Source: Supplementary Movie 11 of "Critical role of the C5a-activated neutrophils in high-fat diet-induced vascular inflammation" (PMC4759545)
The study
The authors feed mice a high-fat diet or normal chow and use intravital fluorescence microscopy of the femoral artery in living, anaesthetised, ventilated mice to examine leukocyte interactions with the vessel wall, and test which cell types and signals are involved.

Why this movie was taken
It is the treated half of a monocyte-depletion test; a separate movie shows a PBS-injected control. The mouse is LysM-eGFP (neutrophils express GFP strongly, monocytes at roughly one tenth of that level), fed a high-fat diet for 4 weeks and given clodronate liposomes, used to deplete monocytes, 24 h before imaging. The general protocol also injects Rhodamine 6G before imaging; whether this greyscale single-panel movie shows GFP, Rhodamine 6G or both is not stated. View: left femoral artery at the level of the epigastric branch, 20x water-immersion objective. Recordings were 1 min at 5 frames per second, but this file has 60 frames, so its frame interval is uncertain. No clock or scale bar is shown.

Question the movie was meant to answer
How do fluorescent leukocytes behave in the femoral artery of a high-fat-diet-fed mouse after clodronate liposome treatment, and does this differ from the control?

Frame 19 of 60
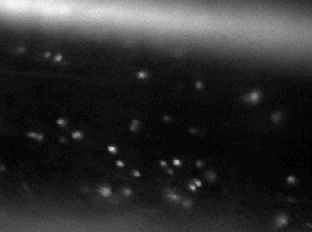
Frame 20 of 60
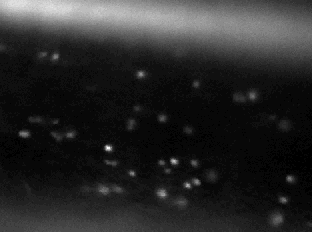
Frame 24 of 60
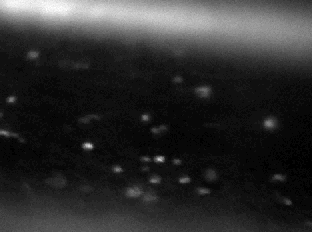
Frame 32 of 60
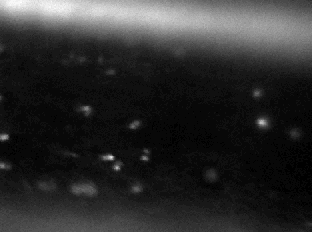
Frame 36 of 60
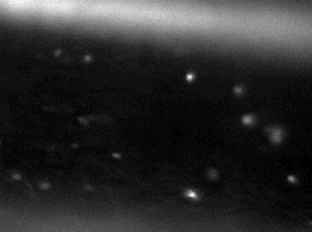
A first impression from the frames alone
Different leukocytes slip and slow at the same places, suggesting patchy adhesion along the artery wall. Seen: the large bright upstream cell creeps through frames 24-41, speeds through the segment level with the fixed cell in frames 41-45, then slows just downstream in frames 46-48. Dimmer cells cross nearly the same segment quickly around frames 45-47, and one slows downstream in frames 51-54. A higher cell also speeds up there in frames 21-24. Near the upper margin, dim cells linger at about one downstream position in frames 19-21 and again in 34-39. The bright upper cell lands close to it after its ten-diameter jump at frame 51. Inference: rollers may cross a ligand-poor stretch and be braked on ligand-rich patches, so some slips belong to the wall and not only to random bond failure. Matches around frames 45-47 and 50-51 are ambiguous, and the sample is small.

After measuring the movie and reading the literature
Rolling cells may slow at shared wall spots
In one of six movies of a mouse leg artery, different rolling white blood cells tended to change speed at the same tiny spots on the vessel wall, but mostly not at the spots first pointed out, the pattern was not found in the other five movies (only two could be tested reasonably), and its cause is untested.

What is missing comes first. The claim of sticky patches needs a ligand or endothelial stain, a repeat in another movie, and the full-rate file. The stain and file do not exist here, and the repeat failed: 0 of 5 other movies, with the PBS control and a high-fat-diet movie near zero (0.02-0.03) at moderate power, and three with too few moving cells, one of them opposite in sign (z=-2.0, 9 tracks).

Fluorescent leukocytes roll leftward, which is downstream, at a median of about 4.5 pixels per frame (flow arrow in Fig 1a). The first reader proposed that different cells slip and brake at the same two places because the wall is unevenly sticky.

The individual events are mostly real. The bright cell creeps until frame 41, slips from x=225 to 176 in frames 42-45, then slows. As shared sites the places fail. No other tracked cell crossed the mid segment in its lane; in a wider window 2 of 4 cells were faster than their own average (z=0.6). Just downstream, 6 of 8 were slower (z=-1.7), and at the upper pause z=-0.9. Only the higher stretch held, 5 of 6 cells, one of six windows and chosen after looking.

The general idea does better in this one movie. Different cells at the same place, at least five frames apart, shared their deviation from their own mean speed: correlation 0.19 against a shuffled null of 0.00+/-0.04, and 0.23 between early and late halves (p=0.002). Agreement is modest, 63% of 113 track pairs, and is gone by 8-12 pixels. It persists at 20-frame gaps, in 18 tracker settings and with fixed spots masked. Against it, end-trimming in the first tracker cut it to z=1.6 and its fall-off across lanes is uneven; nearly simultaneous pairs show nothing (p=0.35); half the signal sits in five sites, the largest with two cells. Slips are also synchronous across the field (0.12, z~7), which partly meets the reader's own refuting condition.

So what is seen is a local, position-tied part of rolling speed in one movie. The cause is untested: ligand, endothelial relief and unlabelled attached cells fit equally. The passages and figures opened report counts, not where cells slow. The nearest opened paper shows uneven ICAM-1 setting neutrophil adhesion and exit sites in culture. What remains new is only the rolling-speed map in an artery, and I give it 20%.

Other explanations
1. Field-wide flow or frame-timing changes. For: same-frame far pairs correlate 0.12, z~7. Against: the positional signal remains after removing each frame's mean, and at gaps of 20 frames (0.239, z=3.5). It is present too; as sole cause 10%.
2. Random bond or tether failure alone. For: the bright cell's slip has no second cell in its lane, so the named slips need nothing more. Against: same-place correlation with a clean offset control. Named slips 65%; field statistic 10%.
3. Tracking or analysis artefact, including a chance result in one movie. For: no repeat in 5 movies, weaker on trimming in the first tracker (z=1.6), uneven fall-off across lanes, weak tie to static background (rho=-0.09). Against: fixed spots masked (z=5.0), 18 settings, same-cell continuation excluded (0.133, null -0.005+/-0.035). 20%.
4. Wall relief, near-wall flow variation, or unlabelled attached cells or platelets rather than ligand: cannot be separated from ligand here. About 35%.

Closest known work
Nearest opened: PMC9827561 (passages): uneven ICAM-1 in cultured endothelium sets neutrophil adhesion and exit hotspots; E-selectin is also uneven but did not mark adhesion. Same: wall-fixed preferred sites. Differs: firm adhesion and exit, culture, rolling cells filtered out.
PMC10378177 (passages): ICAM-1 hot spots under vessel-associated macrophages in inflamed gut venules; removing macrophages raised rolling speed. Differs: venules and mean velocities, not repeated slowing of different cells at one position.
PMC10503216 (passages): ICAM-2 and exit hotspots in culture.
Listings only, not opened: PMC8437435 (junctional protrusions as exit hotspots), PMC7548125 (spectrin/CD44 and rolling), PMC4928115 (tether breakage gives forward microjumps on P-selectin substrate).
Left as new: only the rolling-speed map in an artery, in one movie. Older venule work on spatial variation in rolling (recalled; Sumagin & Sarelius 2006 is cited) was not opened and may cover it.

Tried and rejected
Named mid-vessel fast segment and upper pause as shared sites (not supported). A common function of distance along the vessel (-0.001). Broken tracks of one cell (continuation excluded). Fixed spots capturing tracks (masked). Field-wide timing alone (frame means removed). Track-end trend (detrended and trimmed; weakened in the first tracker). Positive control: injected patch fields of strength 0.75-1.0 found in 80-100% of runs in the main movie, but only 35% at 0.5. Not possible here: the original 5 frames/s file, endothelial or ligand staining, scale calibration.

